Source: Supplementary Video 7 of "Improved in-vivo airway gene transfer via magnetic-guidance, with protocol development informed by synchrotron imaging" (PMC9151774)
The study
The authors use synchrotron phase contrast X-ray imaging to watch magnetic particles in glass capillaries and in the trachea of rats while a magnet is moved nearby, to help plan magnet-guided delivery of lentiviral gene vectors to the conducting airways.

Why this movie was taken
It is the live-animal test of MP5 particles (0.25 µm, 98% Fe3O4; no virus) in an anaesthetised wild-type female Wistar rat, with a magnet moved overhead along the trachea. Greyscale X-ray projection, no fluorescent marker. The rat is supine, mouth to the right, lungs to the left. Four places are shown, named by on-screen labels: proximal ventral, distal ventral, distal dorsal, proximal dorsal. The strong black/white line is the airway surface (white edge on the luminal side); regularly spaced pavement-like patches are cartilage rings. Overlying tissue, such as skin folds, is projected into the same image. One image per breath, played at 20 frames per second, about 15-25 times real speed; field about 1.1 mm wide as acquired. No clock or scale bar is seen in the two frames supplied.

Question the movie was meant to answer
Can the particles be seen in a live airway, and what, if anything, happens to them and the airway surface as the magnet is moved?

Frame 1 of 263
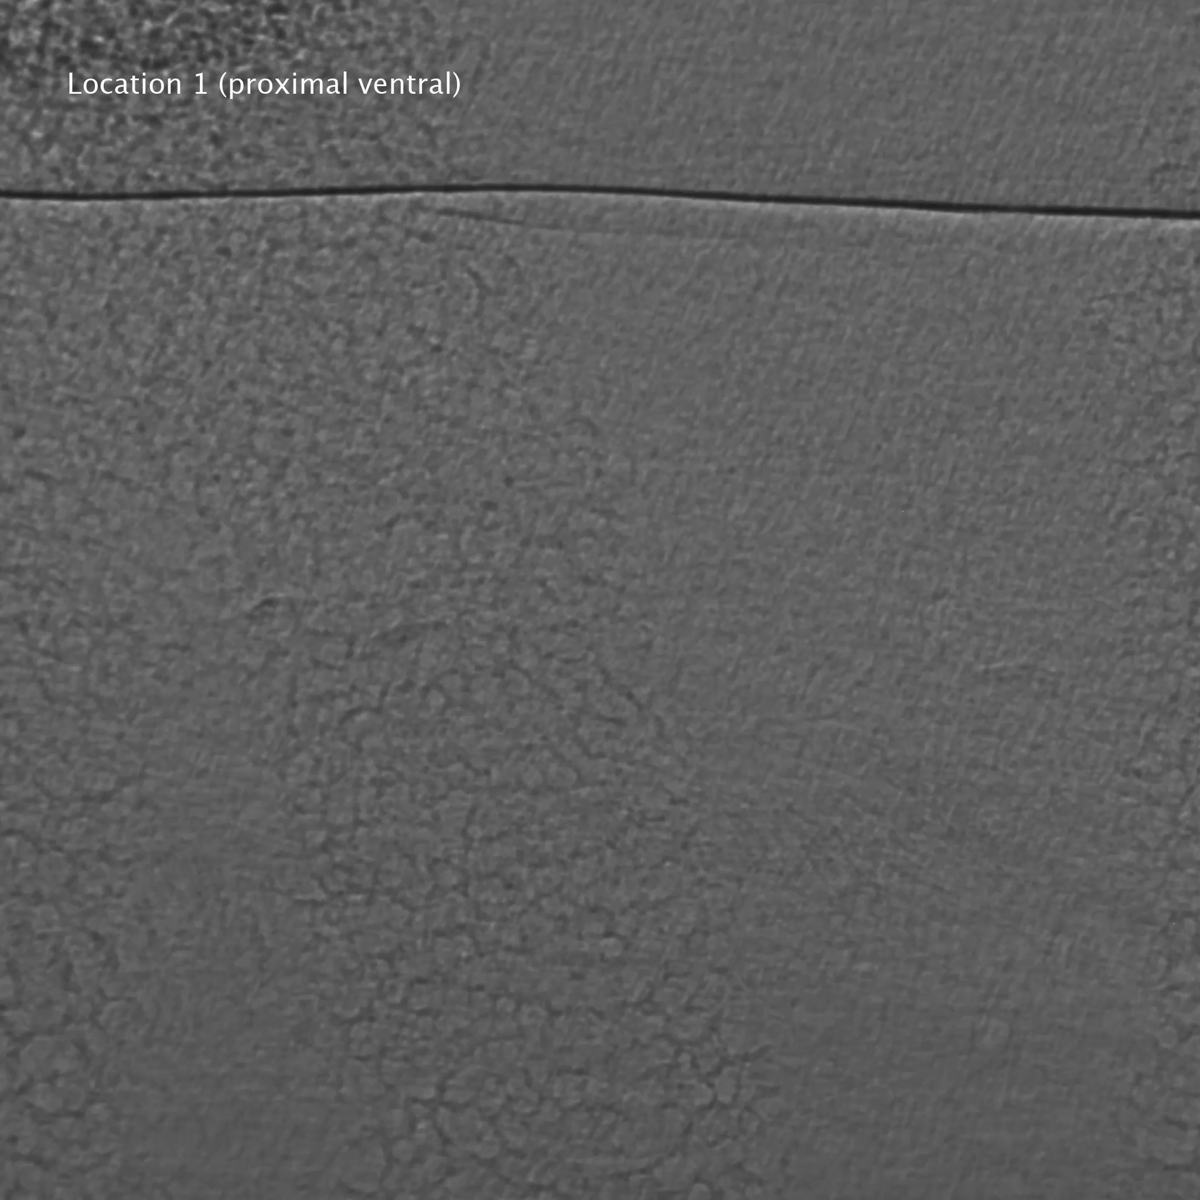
The trachea is a cartilage-braced tube that stays open through every breath while its lining clears whatever lands on it. Here its ventral wall near the mouth is seen in profile: the sharp airway surface runs across the field, with tissue above and the air-filled lumen below. The side walls project through that lumen, so the pavement-like patches, probably chondrocytes in their matrix, mark cartilage rings, and the smoother stretches between them are the softer inter-ring wall. In rodent trachea generally, ciliated and secretory cells maintain a thin liquid layer and sweep it toward the mouth, here rightward. Cilia and liquid film are not resolved.

The experiment asks whether an overhead magnet can hold or move iron oxide particles against clearance, gravity and the surface tension of that liquid. Such control might keep a viral vector against the epithelium for longer. Single 0.25 µm particles are probably too small to see; magnetised particles link end to end along field lines, so fine strings that change their lean as the magnet moves would be the likely readout.

At this moment the ventral surface is smooth, without clumps or projections. Very faint streaks lean lungward in the inter-ring gap near the middle of the airway; they could be strings on the side wall or overlying tissue, and one frame cannot decide. The same is true of a faint line just inside the lumen, which could be a second wall contour, liquid or an overlying fold.

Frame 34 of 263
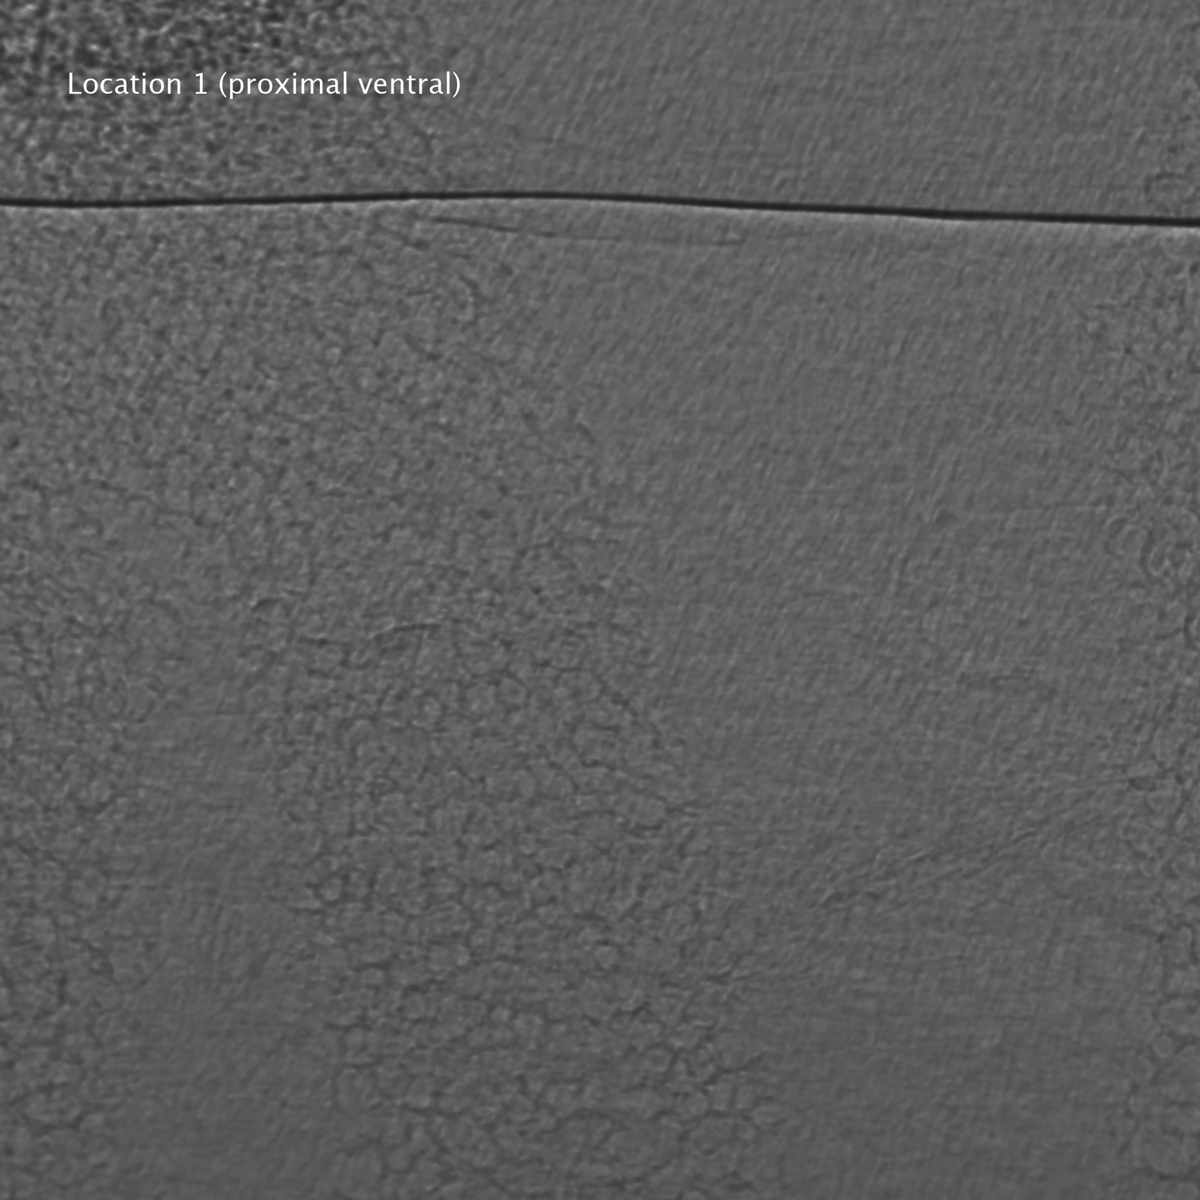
MP5 particles, linked into fine strings, turn with the moving magnet near the middle of the proximal airway, while the ventral wall stays passive. The streaks in the inter-ring gap, about half a millimetre from the ventral surface, lean lungward by some 55-60° from upright for the first dozen breaths, stand upright near frame 20, and by now lean mouthward by about 65°. Chondrocytes beside them keep their pattern and position to within 5-8 µm, and the gap nearer the surface shows no such turn, so sliding skin or tissue does not explain it. In the companion capillary movie of MP5, strings lean toward the side to which the magnet moves; by the same rule the magnet has probably passed from the lungward to the mouthward side. Its position is not shown here. The strings lie within the airway's outline in projection, probably on its side wall.

The ventral surface stays smooth and drifts toward the lumen by only about 7 µm, keeping its curve, which suggests a small change in posture or lung volume. The cartilage ring stays recognisable, consistent with its role as a stiff brace. No clump or projection forms on this surface. The faint line just inside the lumen moves with the surface, which favours a second wall contour over flowing liquid.

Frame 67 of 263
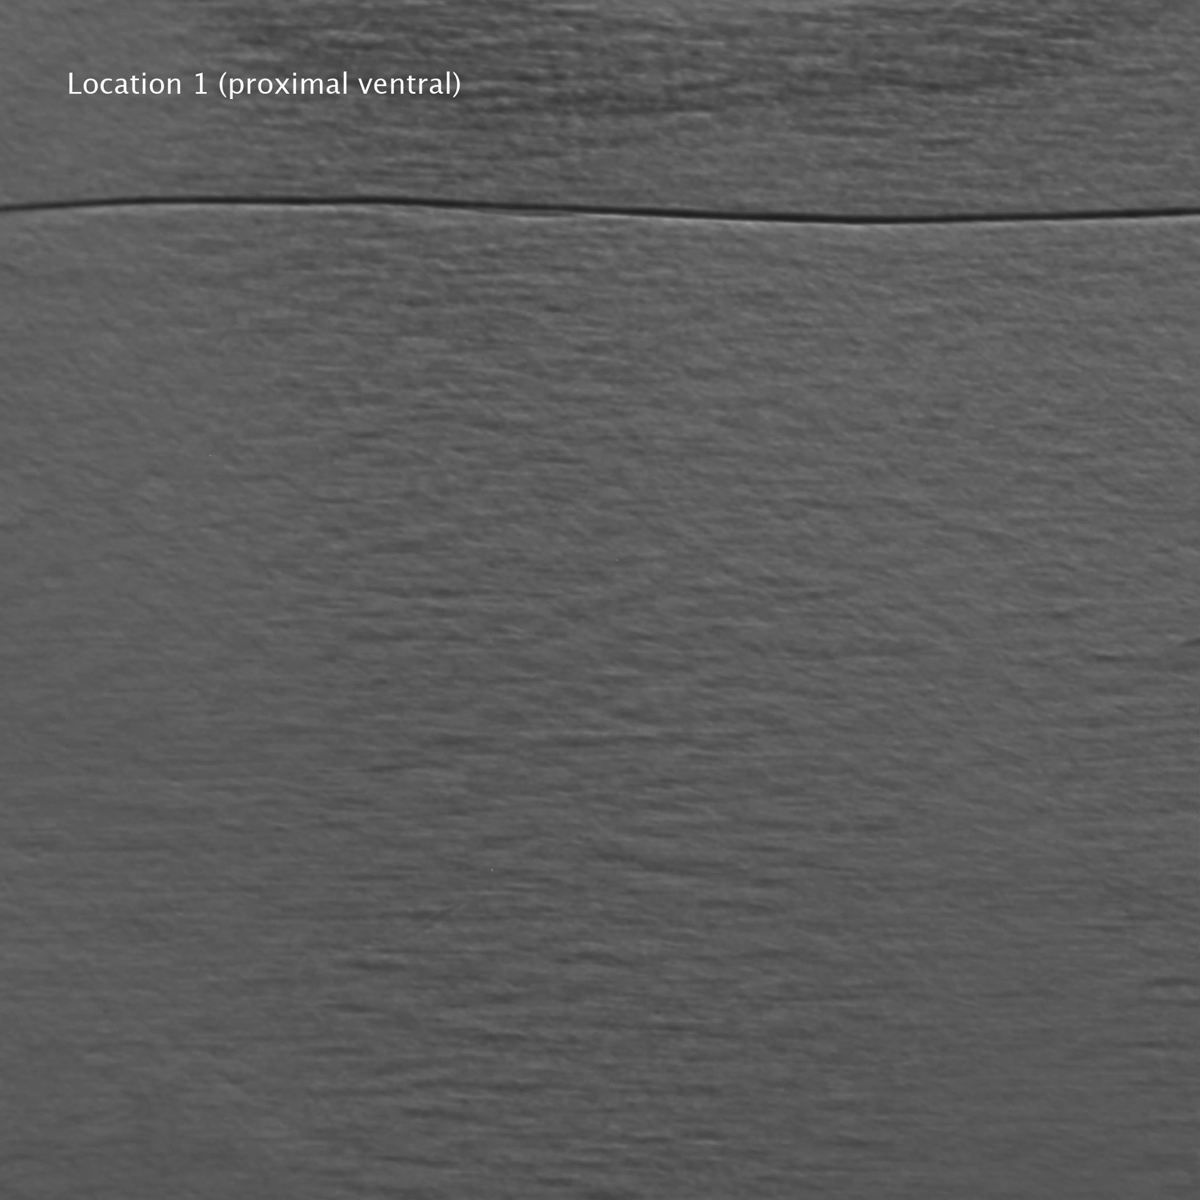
The particle strings swing back through upright to their original lungward lean, completing one magnetic sweep at this site. From about 65° toward the mouth they stand upright near frame 44 and settle at roughly 50° toward the lungs by frame 51, where they stay for some ten breaths. A reversible turn to the same lean fits a magnet carried mouthward and back; breathing would not produce one slow swing lasting tens of breaths. The strings stay in the same zone, so they are rotated but not visibly swept away, and something, probably the viscous or adhesive airway liquid, holds them.

The wall takes no part in this: through frame 62 the cartilage ring and faint inner line hold their place, while the surface wanders by roughly 10 µm between breaths. No clump projects from it.

The tissue and imaged field then slide relative to each other along the trachea's axis. In the current frame the chondrocyte pattern is smeared along the airway, yet the wall stays sharp because it lies parallel to the motion, and another stretch of wall is passing through view. This is probably repositioning toward the next site; ciliary transport would not carry cartilage.

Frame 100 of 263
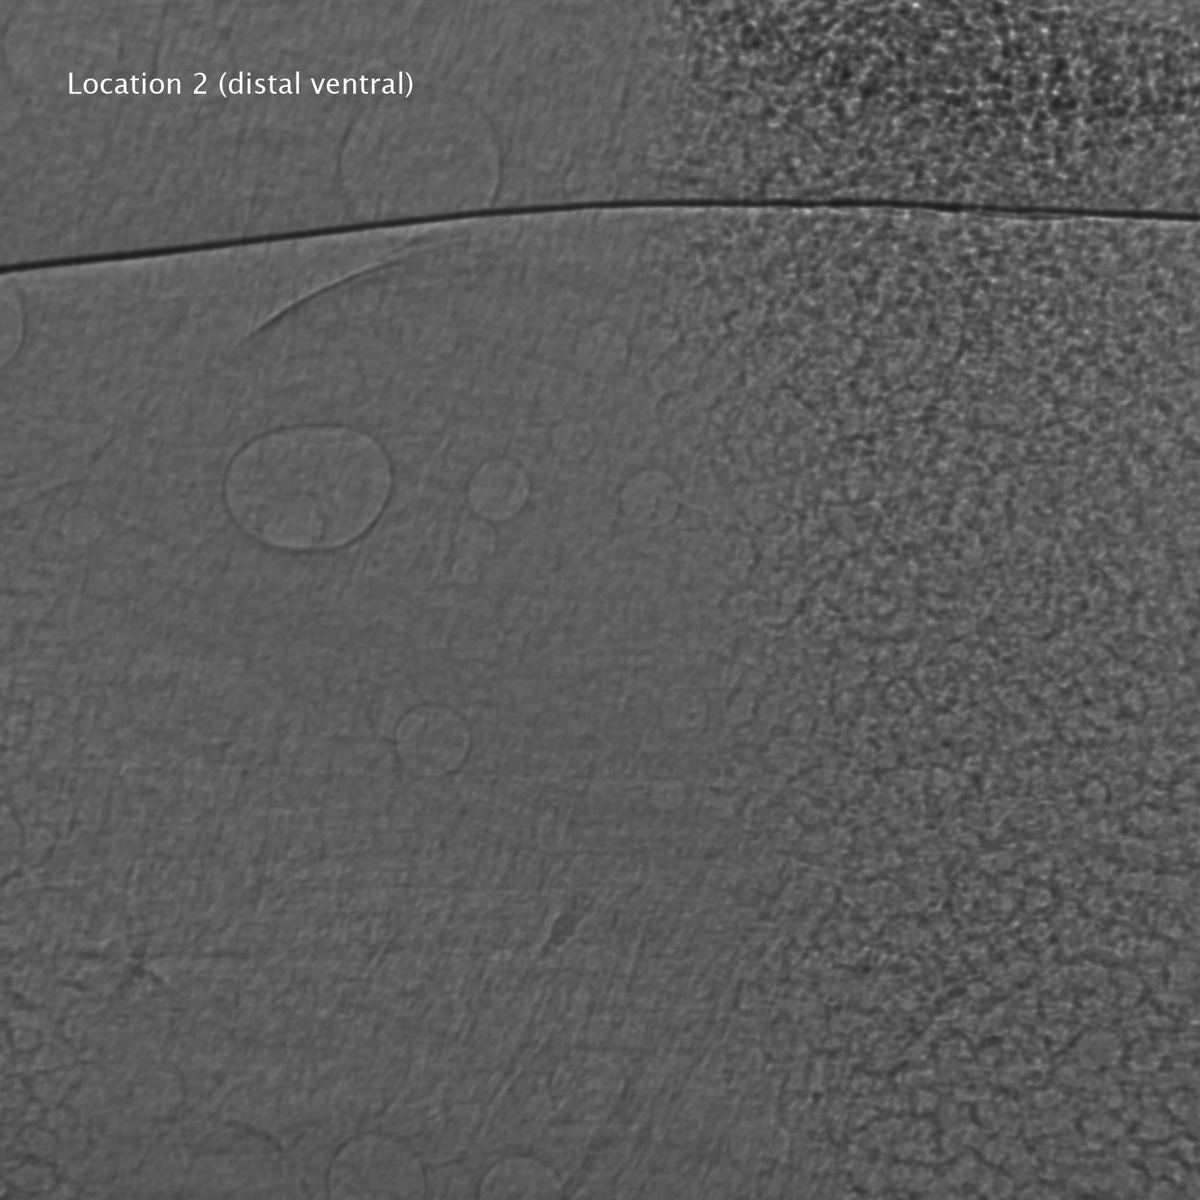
Particle strings near the middle of the distal airway also turn with the magnet, while the ventral wall stays still. Since this site came into view at about frame 69, the strings in the inter-ring gap have leaned lungward by about 32°, stood upright near frame 86, and tilted mouthward by about 20°. A dense dark clot among them moves mouthward by roughly 90 µm between frames 87 and 100, in step with that turn, while the neighbouring cartilage shifts only a few µm. It is probably a thicker bundle, or debris caught in the strings. The shared turn fits a magnet passing overhead toward the mouth. Ciliary clearance would also carry cargo mouthward, but it would not tilt a whole field of strings.

The ventral surface keeps the same gentle curve, with no clump or projection growing from it. The ring's pavement pattern softens briefly and then sharpens in the same place, which fits residual movement on some breaths.

Several smooth round or oval bodies, roughly 50-150 µm across, are projected over the inter-ring region and hold their positions as the strings turn. One extends beyond the airway surface, so it probably lies in or on the overlying tissue; fat cells or trapped bubbles are both possible. The curved line just inside the lumen also stays fixed and could be a wall contour, an overlying fold or a liquid edge.

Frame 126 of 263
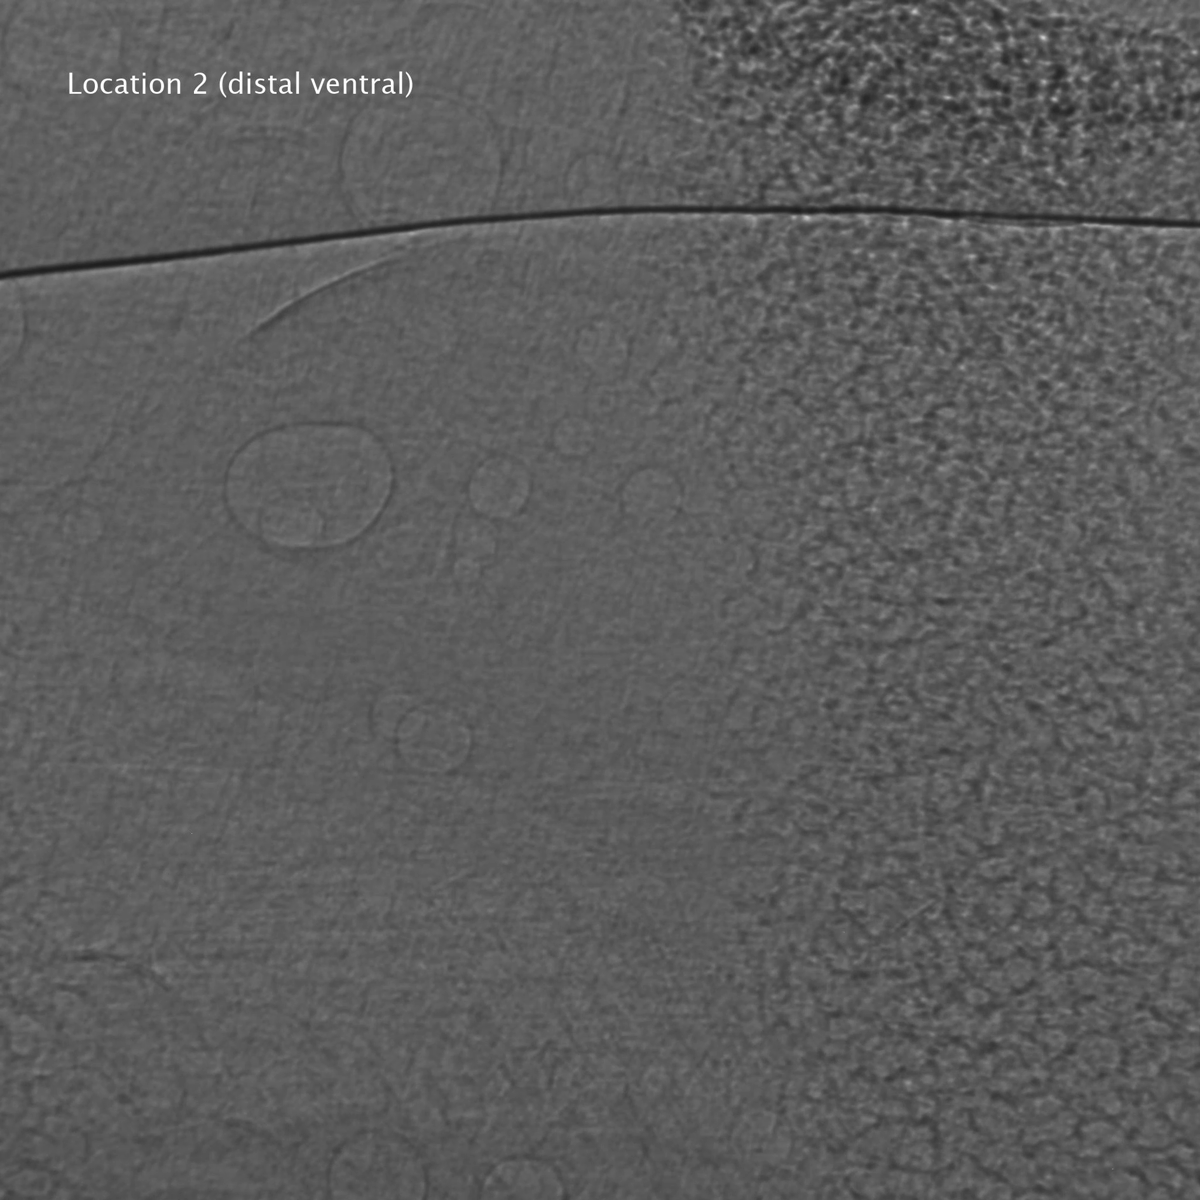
The particle strings return through upright to the lungward lean, so the distal site completes its own magnetic sweep. They tilt mouthward by 25-30° until about frame 107, stand upright near frame 111, and rest at about 32° lungward from frame 118 onward, the lean they began with. The dark clot creeps another 15 µm mouthward, then turns back as the strings pass upright and blurs into them, so its travel reverses with the field and is not net clearance. The strings extend over roughly 0.1 mm, mainly 0.5-0.8 mm from the ventral surface, near mid-airway. They remain in place after the sweep, which suggests that the liquid or surface anchors them while the magnet only re-aims them.

The ventral surface itself stays clean. It shifts unevenly toward the lumen by about 5 µm, similar to the earlier breath-to-breath wander, and no clump grows from it. The brightness along the edge beside the cartilage varies between breaths, so it is not evidence of particles gathering.

The larger round bodies and the free end of the curved inner line barely move while the surface shifts and the strings turn. They are therefore probably not fixed to this stretch of wall: the bodies fit fat cells or bubbles at another depth, and the line a side-wall contour or overlying fold.

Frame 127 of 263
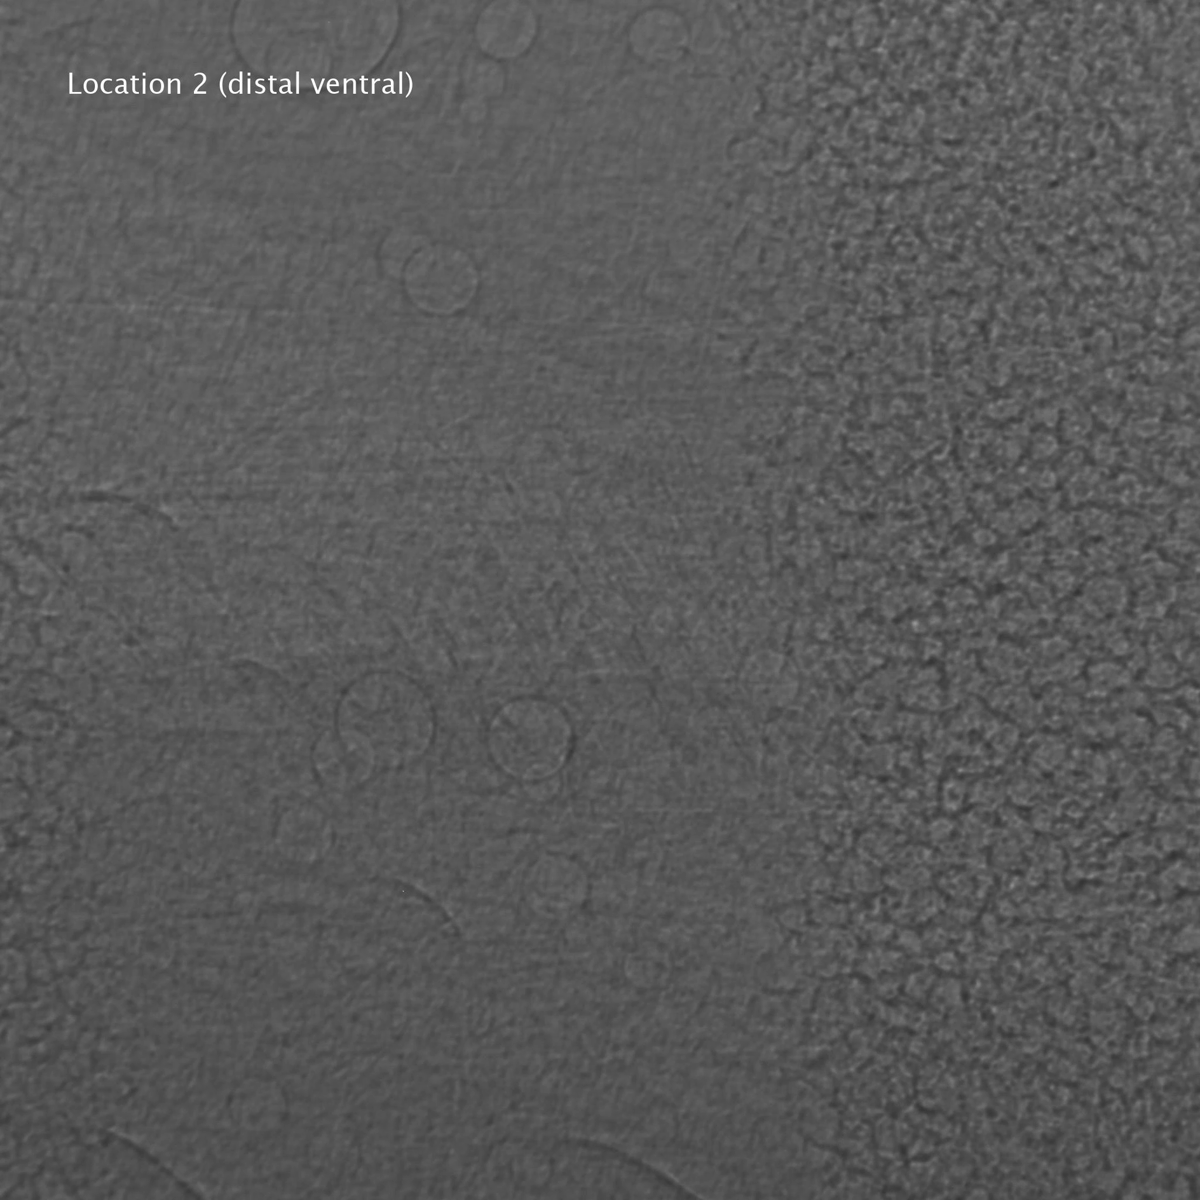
The trachea itself does nothing new within this single breath; the view slides along its side wall, away from the ventral surface and toward the dorsal wall. The cartilage ring, the round bodies and a small dark crease all shift together by about 0.4 mm, almost straight across the airway's long axis, keeping their spacing. Breathing had moved the wall only 5-10 µm, and a magnet pulling on particles would not carry cartilage with them, so this is almost certainly repositioning toward the distal dorsal site, even though the label still reads ventral.

The ring continues down the side wall as a broad chondrocyte-like band, and more patterned tissue on the lungward side is probably the neighbouring ring. Between them lie more round bodies, their scatter still compatible with fat cells or bubbles. Short curved edges come into view too, possibly wall contours or folds.

The zone that held the strings should now lie near the centre of the field, but they are too faint to measure in one breath. No airway surface is in profile, so this frame cannot test for deposits there. The distal ventral sequence thus ends with one completed swing of the strings and an unchanged wall.

